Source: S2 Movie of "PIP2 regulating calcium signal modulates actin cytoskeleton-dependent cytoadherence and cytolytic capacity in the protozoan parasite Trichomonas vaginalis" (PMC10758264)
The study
The authors ask whether the membrane lipid PIP2 and intracellular calcium play a part in shape change, actin assembly and attachment to host cells in this parasite. They compare isolates, overexpress a PIP2-making kinase or its kinase-deficient mutant, and use drugs.

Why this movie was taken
Trophozoites of the adherent isolate TH17, which can change from a flagellate to an amoeboid form on contact with a surface, were loaded with the calcium indicator Calcium Green-1-AM (green, brighter when calcium rises) and placed on a glass slide at 37°C. Three panels, labelled left to right: DMSO (solvent control); Edelfosine (phospholipase C inhibitor, given as a pretreatment); EGTA (chelates calcium outside the cell, present in the medium; its pretreatment is not labelled, presumably DMSO). Time-lapse fluorescence, one frame per 40 s for about 20 min; printed clock 00:00 to 19:20 (min:s). Scale bar 10 µm in each panel.

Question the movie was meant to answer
Does the calcium signal, or the shape of the cell, change over time on glass, and does this differ between the three conditions?

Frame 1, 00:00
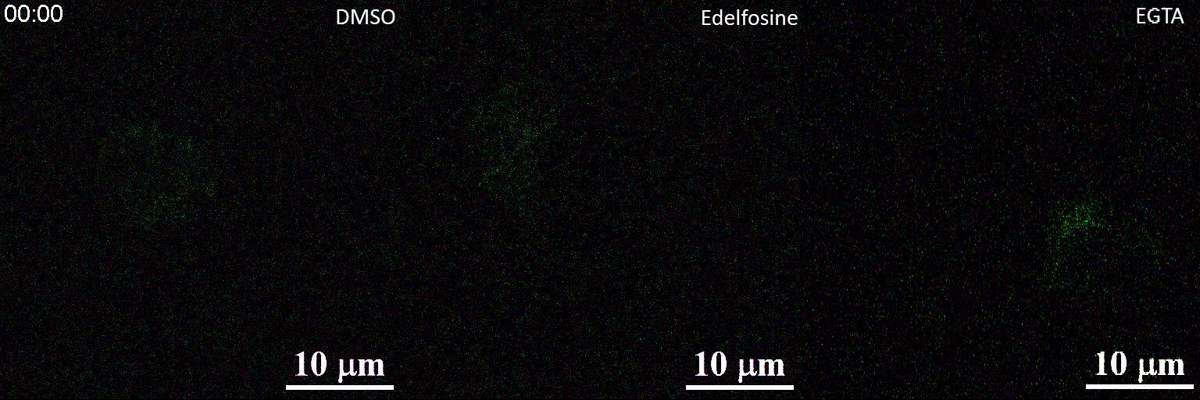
Each panel holds a *Trichomonas vaginalis* trophozoite, a parasite that swims with flagella but, in adherent isolates such as TH17, can flatten on a surface into an amoeboid form that needs actin assembly (PMC10434240). Cells normally keep cytosolic calcium very low by pumping it out or into internal stores, so a brief opening of channels can act as a signal to the cytoskeleton. In many eukaryotes phospholipase C cuts PIP2 into diacylglycerol and IP3, and IP3 releases stored calcium; PIP2 itself also regulates actin-binding proteins and channels. Whether contact with glass engages such a route here is the question. Edelfosine should block PIP2 cleavage; in TH17 it suppresses iron-induced swings in PIP2 (PMC11796385). EGTA removes the external calcium that could enter across the plasma membrane.

At the start, the DMSO and edelfosine cells may be near resting calcium, since Calcium Green barely rises above the noise, though poor dye loading would look the same. The DMSO cell gives a faint, patchy, roughly rounded signal about 11 µm across, with no obvious pseudopod. The EGTA cell shows only a patch on one side, about twice as bright as either of the other cells, which may reflect dye loading or focus as much as calcium, because this single-wavelength dye reports all of these. With outlines this weak, shape cannot yet be judged firmly, so each cell's later change matters more than comparing brightness between panels now.

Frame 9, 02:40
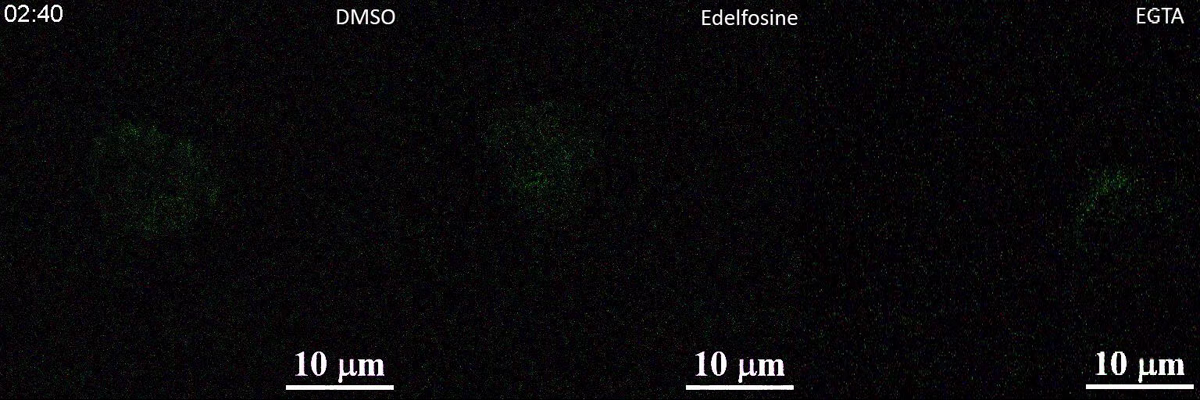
None of the three parasites has mounted a sustained calcium rise in the first 2 min 40 s on glass. The DMSO cell holds its place and stays rounded without a clear pseudopod. Its Calcium Green signal and outline are only marginally clearer, so it has probably settled on the glass, but a calcium response cannot be claimed yet.

The other two trophozoites shift by a few micrometres, the edelfosine cell by about 3 and the EGTA cell by 4–5, suggesting weaker anchoring, perhaps with flagella still nudging them. The edelfosine cell about doubled its Calcium Green signal throughout at 02:00, then returned almost to its dim level within 40 s. Its edge was no sharper relative to its brightness, so passing through focus is not the obvious explanation. A brief calcium pulse through a route that does not need phospholipase C would fit, but so would a momentary change in excitation or exposure, and one time point cannot decide. The EGTA cell still shows only a one-sided crescent, probably the part in focus or a dye-rich region, so its full shape remains unreadable.

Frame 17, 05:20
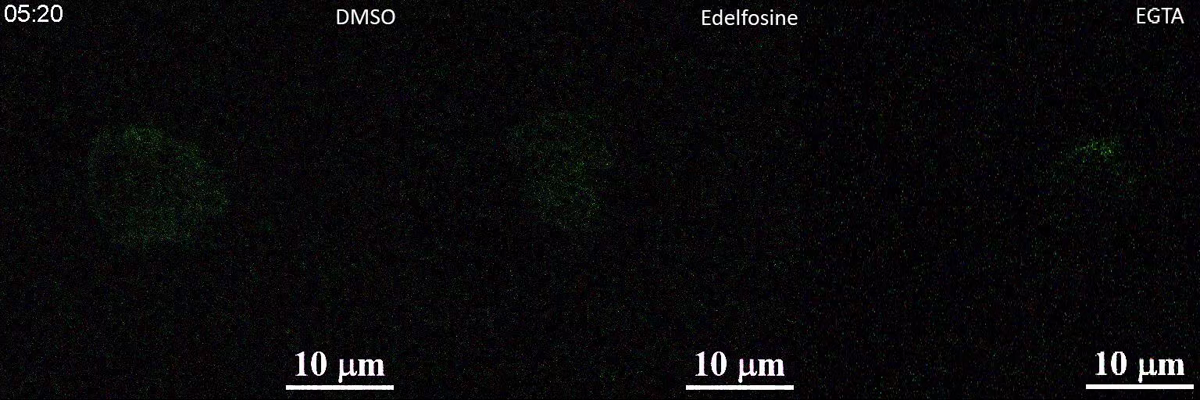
The DMSO trophozoite may be starting to spread on the glass. It stays in place while its footprint widens from roughly 12 to 13 µm, and from about 04:00 one side bulges into a blunt corner that is still there at 05:20. This could be early actin-driven protrusion, though the gain is close to the uncertainty of so faint an edge, and settling into focus could add to it. Its Calcium Green signal is slightly fuller across the cell, at most a small rise and not a spike, so any shape change so far comes without a large calcium transient.

The edelfosine cell stays dim and drifts about 2 µm, with an intermittent notch in its side that may reflect wobbling or turning. Its earlier brightening has not recurred. The EGTA cell moves another 3–4 µm with its bright cap facing the direction of travel. The cap brightens modestly around 04:00–04:40 and then fades, probably because its tilt or focus changes, although local release from stores remains possible.

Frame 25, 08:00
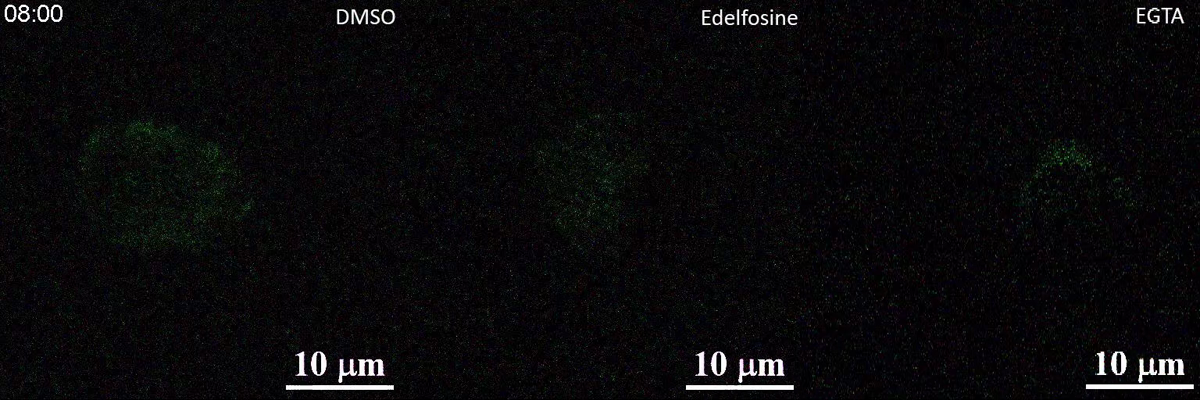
The DMSO trophozoite now looks convincingly engaged in spreading. Its footprint lengthens gradually from about 13 to 16 µm, mostly by extending the blunt corner noted earlier (about 2.5 µm), while the opposite side creeps outward by roughly 1 µm. Pushing outward from an attached body would suit actin assembly at the margin; in fixed amoeboid TH17 cells F-actin is concentrated beneath the leading edge (PMC10434240), though actin is not labelled here. Calcium Green is brighter in a band just inside the margin than in the middle, about 1.5-fold, but thickness or dye exclusion from internal compartments could explain this, so localized calcium entry is only a guess. No large calcium spike accompanies the growth at this sampling rate.

The edelfosine cell doubles its signal throughout at 06:40 and is dim again by 07:20, much as at 02:00 and to almost the same level. This recurrence makes brief calcium pulses more plausible, and its normalized edge again does not sharpen, which weakens focus as the cause. However, two pulses caught at random moments should rarely match so closely, so an excitation or exposure step remains a rival. It does not visibly spread afterward, and it drifts 2–3 µm.

The EGTA cell shifts about 3 µm; its cap opens into an arc roughly 10 µm across, probably exposing more margin as the cell tilts rather than extending a pseudopod.

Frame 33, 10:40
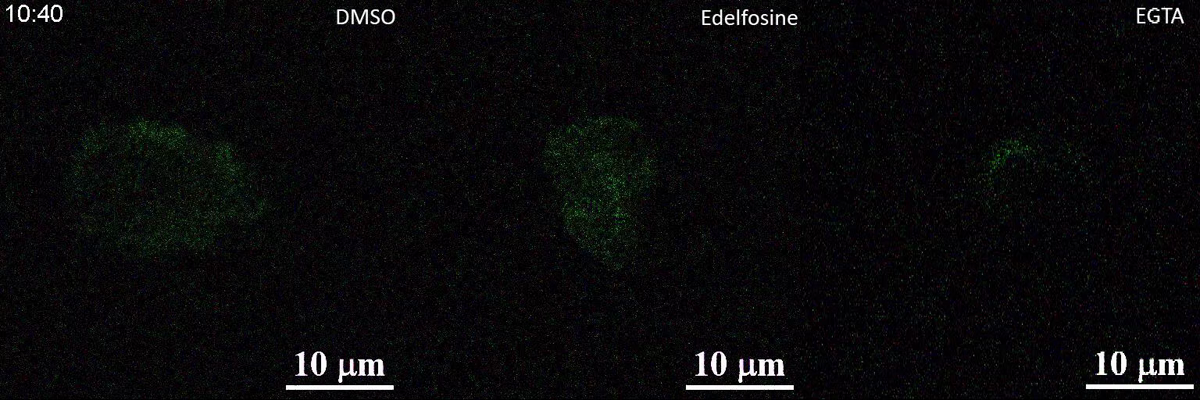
The DMSO trophozoite keeps spreading along one axis. Its length grows gradually from about 16 to 18 µm while its width stays near 13 µm. Most of the gain comes from the blunt leading corner, with up to 1 µm added by the rounded end, which suits continued actin-driven protrusion from an anchored body. Calcium Green stays modest and clearer toward the margin than in the interior. The dimmer middle probably reflects dye-poor compartments or thinning, so a calcium gradient is not established.

The edelfosine cell brightens throughout at 08:40, dims by 09:20 and brightens again at 10:40. Each time the signal doubles to nearly the same level as in the two earlier episodes, while its edge, allowing for brightness, is no sharper than in the dim frames. Focus cycling is therefore a weak explanation. Calcium pulses that survive the inhibitor are possible, perhaps through entry or residual store release, with pumps restoring rest. Their nearly equal size is odd for pulses sampled every 40 s, unless each one saturates the dye; stepwise changes in excitation or exposure would also give it. Its tapered outline, about 10 by 14 µm, matches in the two bright frames, so no spreading follows.

The EGTA cell travels about 5 µm as its arc weakens, with no sustained signal rise. It is probably still poorly anchored, though its whole outline remains hidden.

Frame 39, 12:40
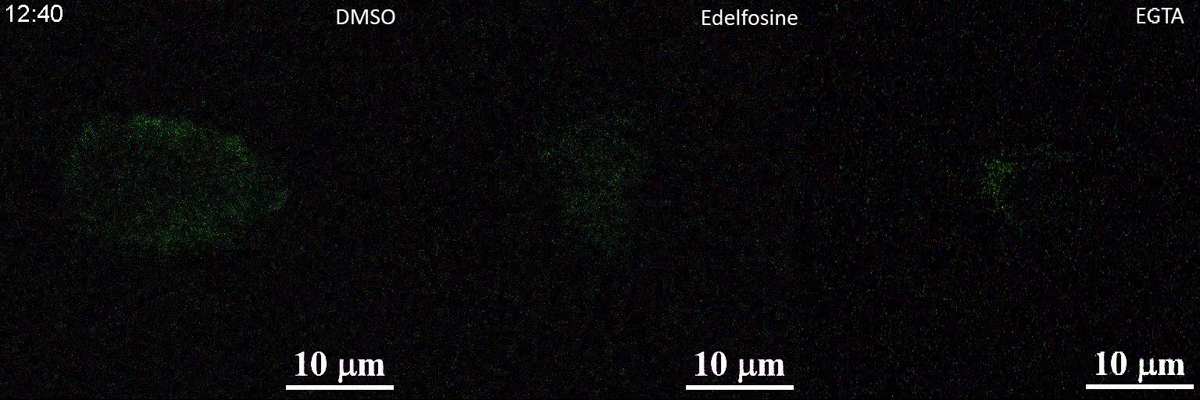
The DMSO trophozoite continues to elongate, apparently in steps rather than at a steady creep. Its leading end barely advances until 12:00, then a small nub pushes out by nearly 2 µm within 40 s, taking the cell from about 18–19 to 21 µm long while its opposite side changes by only about 0.5 µm. A fresh actin-driven pseudopod would fit, although the protruding axostyle, the microtubule rod at the posterior end, could look similar. Calcium Green does not surge before or during this step, so any trigger would have to be small, local or shorter than the sampling interval.

The edelfosine cell falls dim by 11:20 and is still dim at 12:00, with little displacement. The picture of this cell at 12:40 is the one from 12:00 shown again, so it says nothing about calcium or movement in the last 40 s. The dim frames keep the same relative edge sharpness as the bright one, so the decline is unlikely to be simple defocus. It has not spread.

The EGTA cell's bright patch slides a few micrometres along one side of a faint rounded margin, without sustained brightening. The body is probably rocking or turning, with no pseudopod evident.

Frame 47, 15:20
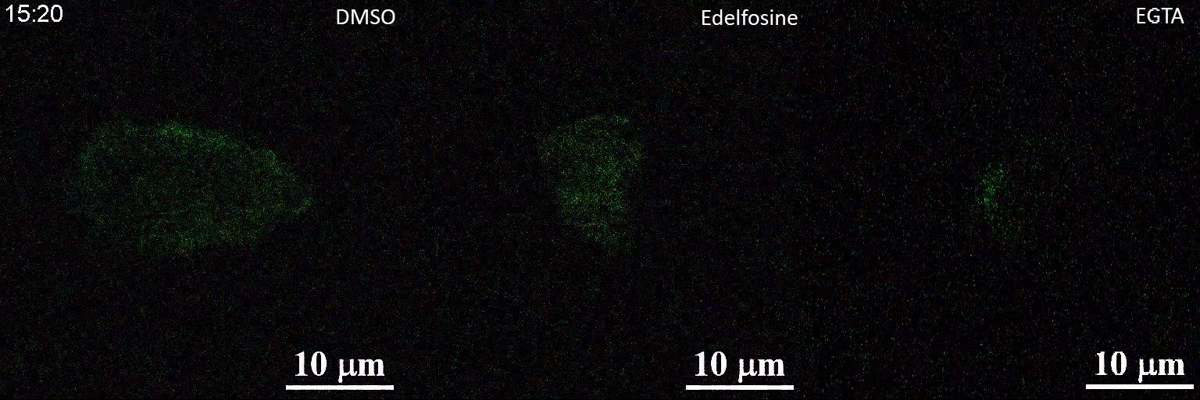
The DMSO trophozoite keeps elongating, now slowly. Its tip gains about 2 µm, mostly before 14:00, bringing the cell to roughly 22 µm long and still 12–13 µm wide. The earlier nub has merged into a broader, tapered front, as if cytoplasm filled in behind it. This leans toward a pseudopod over a bare axostyle tip, though a tapered posterior end around that rod remains possible. The opposite margin stays where it was. Calcium Green again stays modest, with no spike accompanying this advance.

The edelfosine cell remains dim through 14:40, then doubles its signal throughout by 15:20, the fifth such event, at irregular intervals but again to the same level. Its place and outline (about 10 by 13 µm) barely change and its relative edge sharpness does not either, so refocusing is unlikely. A calcium pulse in an anchored cell would fit; so would a step in excitation or exposure. It still does not spread.

The EGTA cell's bright patch shifts by about 2 µm, without a sustained rise or visible pseudopod.

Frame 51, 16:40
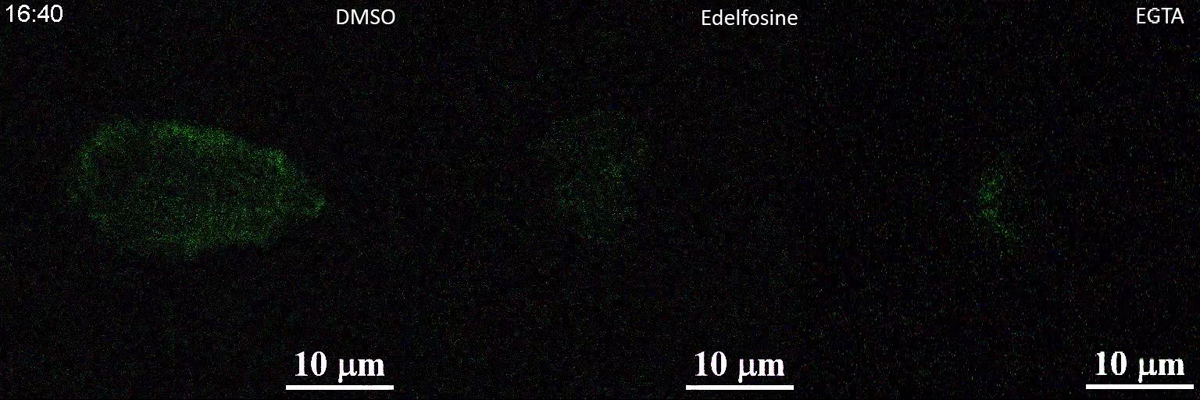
The DMSO trophozoite begins a clear rise in Calcium Green as it advances again. Across the whole cell the signal climbs by roughly 40% between 15:20 and 16:40, more than it gained over the previous five minutes. The margin and interior rise nearly in proportion and the edge is no sharper, so a cell-wide calcium rise fits better than refocusing or entry confined to the membrane; continuing dye activation remains possible. The tip hardly moves until 16:00, then gains about 1 µm by 16:40, bringing the cell to roughly 23 µm long while the opposite margin holds. The front now narrows beyond a distinct shoulder into a pointed nub, so my earlier lean toward a pseudopod over an axostyle-supported posterior tip looks less secure. Overall lengthening still fits actin-driven spreading.

The edelfosine cell loses its brightening within 40 s and stays dim, keeping its place and approximate outline. Rapid calcium removal could do this, as could a return to lower excitation; either way, the episode is not followed by spreading.

The EGTA cell's arc shifts about 1 µm and returns, with at most a slight gain in its visible area and no pseudopod.

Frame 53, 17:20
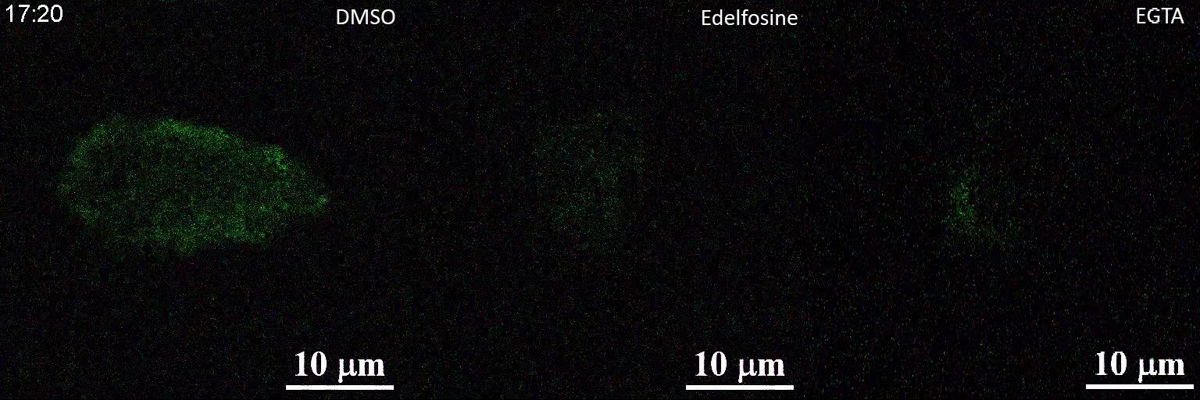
The DMSO trophozoite now extends mainly at its rounded end, which held its place through the previous minutes. That end moves outward by about 1 µm within 40 s, while the shoulder holds its place and the pointed nub gains less than 0.5 µm, bringing the cell to roughly 25 µm long. Because the shoulder stays put, this looks like stretching rather than sliding. Actin assembly may now be pushing at both ends, or the anchorage at the rounded end may have loosened enough to let it creep. Calcium Green rises by a further 20–25%, in the interior and along the margin alike, and the edge stays as sharp as before. This is now a sustained climb rather than a spike, and a cell-wide calcium rise is its simplest biological reading, though the dye alone cannot exclude continuing dye activation.

The edelfosine cell stays dim and unspread, shifting about 1 µm. The EGTA cell's bright arc moves about 2 µm and covers more of the margin than 40 s earlier, without becoming clearly more intense. More of the cell edge may have come into focus or settled near the glass; a pseudopod is not evident.

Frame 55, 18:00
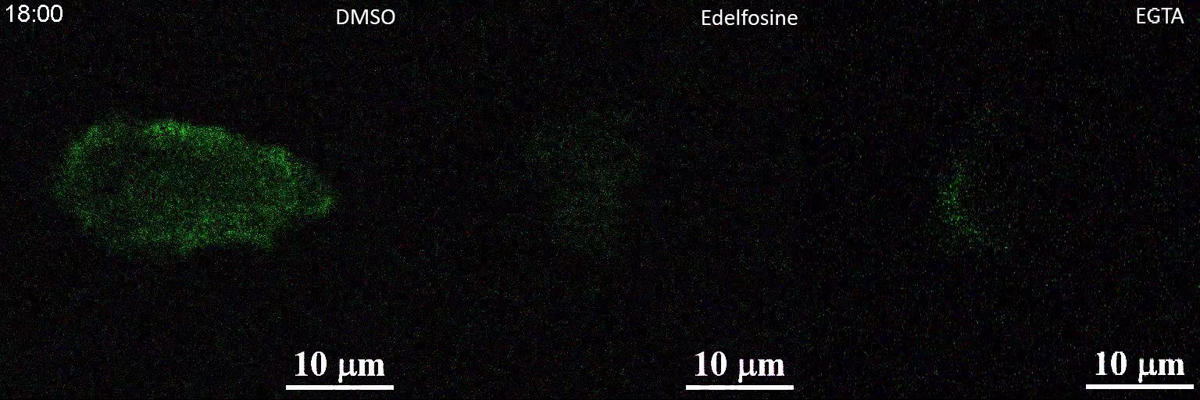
The DMSO trophozoite makes its steepest Calcium Green rise so far: the signal gains roughly a third or more within 40 s and is now more than twice its level at 15:20. The margin, interior and nub all brighten in proportion and the outline is no sharper, so this looks like a cell-wide calcium rise rather than one confined to the membrane or produced by refocusing. Entry from outside or release from stores could supply it; increasing dye activation is still possible. Since the rise comes late in the elongation, it could accompany or sustain spreading but would not explain its start.

The cell is still stretching slightly. The pointed end and the rounded end each move outward by up to 0.5 µm while the shoulder stays in place, bringing it to nearly 26 µm long with little change in width. The nub looks fuller, but mainly because it is brighter, so this does not tell a pseudopod from a tip supported by the axostyle.

The edelfosine cell stays dim and in place, with no spreading. The EGTA cell's arc shifts about 1 µm and again covers somewhat more of the margin, without a pseudopod.

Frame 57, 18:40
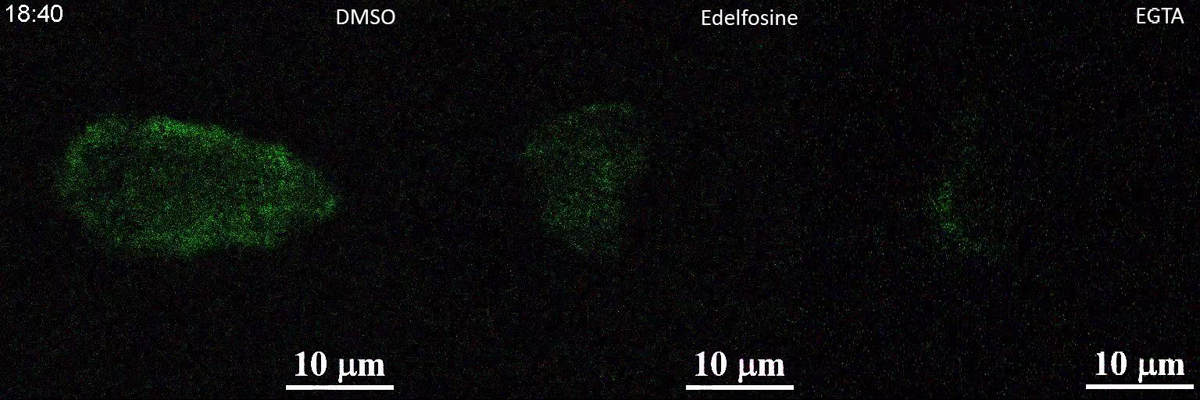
The edelfosine-treated trophozoite shows its sixth cell-wide brightening, again within 40 s. Calcium Green doubles to the same level as in the earlier episodes, while the cell keeps its place and a tapered footprint of about 11 by 14 µm, a little broader than at 15:20 but without a pseudopod. Its relative edge sharpness does not change, so refocusing is unlikely. Intermittent calcium entry or residual store release, followed by pumping, could give this pattern. Six events of nearly equal size would be surprising for short pulses sampled every 40 s unless each saturates the dye, so a step in excitation or exposure cannot be excluded. If these are real pulses, they are not enough by themselves to make this cell spread.

The DMSO trophozoite pauses in its elongation: both ends stay within about 0.5 µm, at roughly 26–27 µm. Calcium Green gains only about 5% after its steep climb, so the signal is levelling off at a high value, in the margin and interior together.

The EGTA cell's arc shifts less than about 1 µm and lengthens along the margin to nearly 15 µm, without becoming more intense. More of its edge has come into focus or onto the glass; this is not yet evidence of a calcium rise or a pseudopod.

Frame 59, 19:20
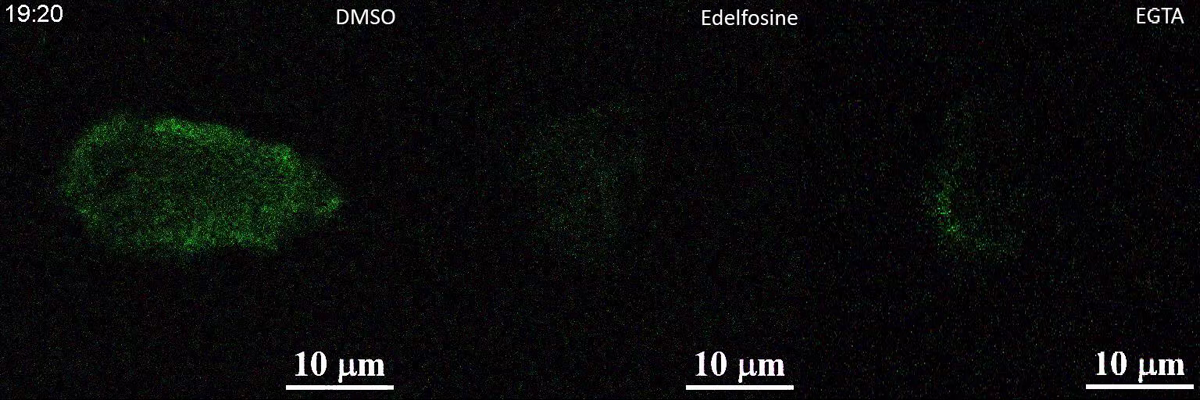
The edelfosine-treated trophozoite returns to its dim state within 40 s, ending its sixth brightening without an obvious pseudopod. Its faint footprint stays in place.

The DMSO trophozoite holds its elongated form at about 26–27 µm, and its Calcium Green stays on a high plateau. The pointed tip advances by roughly 0.5 µm and the rounded end draws in by nearly as much, which hints at a slight forward shift but is near the edge uncertainty. The EGTA cell's arc moves under 1 µm but becomes plainly larger and brighter, spanning about 15 µm of margin. Late settling or tilting onto the glass could expose this edge; a late calcium rise from stores is possible too. No pseudopod is visible.

Over the whole movie, only the DMSO cell more than doubles its length. Its Calcium Green climbs slowly until about 15:20, then rises about 2.4-fold by 18:00 and levels off. Its edge profile stays the same during that late rise, so flattening into focus is a poor explanation; a sustained calcium rise fits, with dye activation as a rival. One cell per condition cannot establish whether phospholipase C or external calcium is required, or show that calcium drives the spreading.

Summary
An adherent trophozoite must turn surface contact into attachment and cytoskeletal reshaping. Calcium entering from outside or released from stores could help control actin, while PIP2 can act itself or be cleaved by phospholipase C. Here only calcium-dye fluorescence and shape are visible.

The DMSO cell starts dim and rounded, about 11 µm across. It bulges on one side from about 04:00 and reaches roughly 16 µm by 08:00, 22–23 µm by 15:20 and 26–27 µm by 19:20. It first widens to about 13 µm, then stretches along one axis, probably by actin assembly from an anchored body. Calcium Green climbs slowly until 15:20, then rises about 2.4-fold by 18:00, in margin and interior alike, and levels off.

The edelfosine cell drifts about 8 µm in the first 9 min, then mostly holds its place. It doubles in brightness six times (02:00, 06:40, 08:40, 10:40, 15:20, 18:40), each time to nearly the same level and dim again by the next frame, and never visibly elongates. Its 12:40 image repeats 12:00. The EGTA cell shows only a shifting arc, displaced by about 11 µm overall. From about 17:20 the arc grows, reaching 15 µm and its highest total signal at 19:20, without an evident pseudopod.

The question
Partly answered. The DMSO cell changes both shape and calcium signal: compare 00:00, 08:00, 15:20 and 19:20. Its signal strengthens while its footprint grows more than 2.5-fold, so spreading a fixed amount of fluorescence would not explain it. Its edge stays equally sharp during the late rise, which argues against refocusing; continuing dye activation remains possible. The edelfosine cell shows only transient brightening (15:20 against 17:20). The EGTA cell shows no sustained rise until its arc enlarges in the last two minutes (16:40 against 19:20), perhaps from settling or tilting. Neither visibly elongates, though most of the EGTA cell's outline is hidden.

The differences are compatible with a role for phospholipase C and external calcium; in other TH17 experiments EGTA lowers a raised Calcium Green signal (PMC11796385). They are weak evidence here. In the study's unlabelled movie of TH17 on glass (S1), one of four cells stays round for over 25 min, and in other work about 60% of TH17 cells on a slide became amoeboid (PMC10434240). One cell that fails to spread therefore need not be showing a drug effect. With a non-ratiometric dye and no actin or adhesion marker, the movie cannot show that calcium causes spreading.

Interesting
1. The DMSO cell gains most of its length before its steep Calcium Green rise, and elongation pauses as the signal levels off. Calcium might sustain or follow spreading more than start it, or a small early rise may be missed. The order is fairly certain, its meaning is not. Test with a ratiometric sensor, an actin reporter and faster imaging, adding EGTA before or after spreading begins.

2. The edelfosine cell brightens repeatedly and briefly, at intervals of 2–5 min, to within about 3% of the same level. Its relative edge sharpness does not change, so focus is an unlikely cause. Calcium pulses that saturate the dye, through a route that survives the inhibitor, are possible; steps in excitation or exposure would explain the equal size more simply. Confidence in a calcium origin is low. Test with a calcium-insensitive dye in the same cell and faster imaging, then remove external calcium or block store uptake.

3. The DMSO cell elongates along one axis into a pointed end. The pointed end advances about 11 µm in all and the rounded end about 3 µm, the latter mostly before 12:00 and again at 17:20. The axostyle may set this axis, or firmer anchorage at one end may direct protrusion. The polarity is fairly certain; whether the tip is a pseudopod or axostyle-supported is not. Test by imaging labelled tubulin, actin and contact sites in many cells.

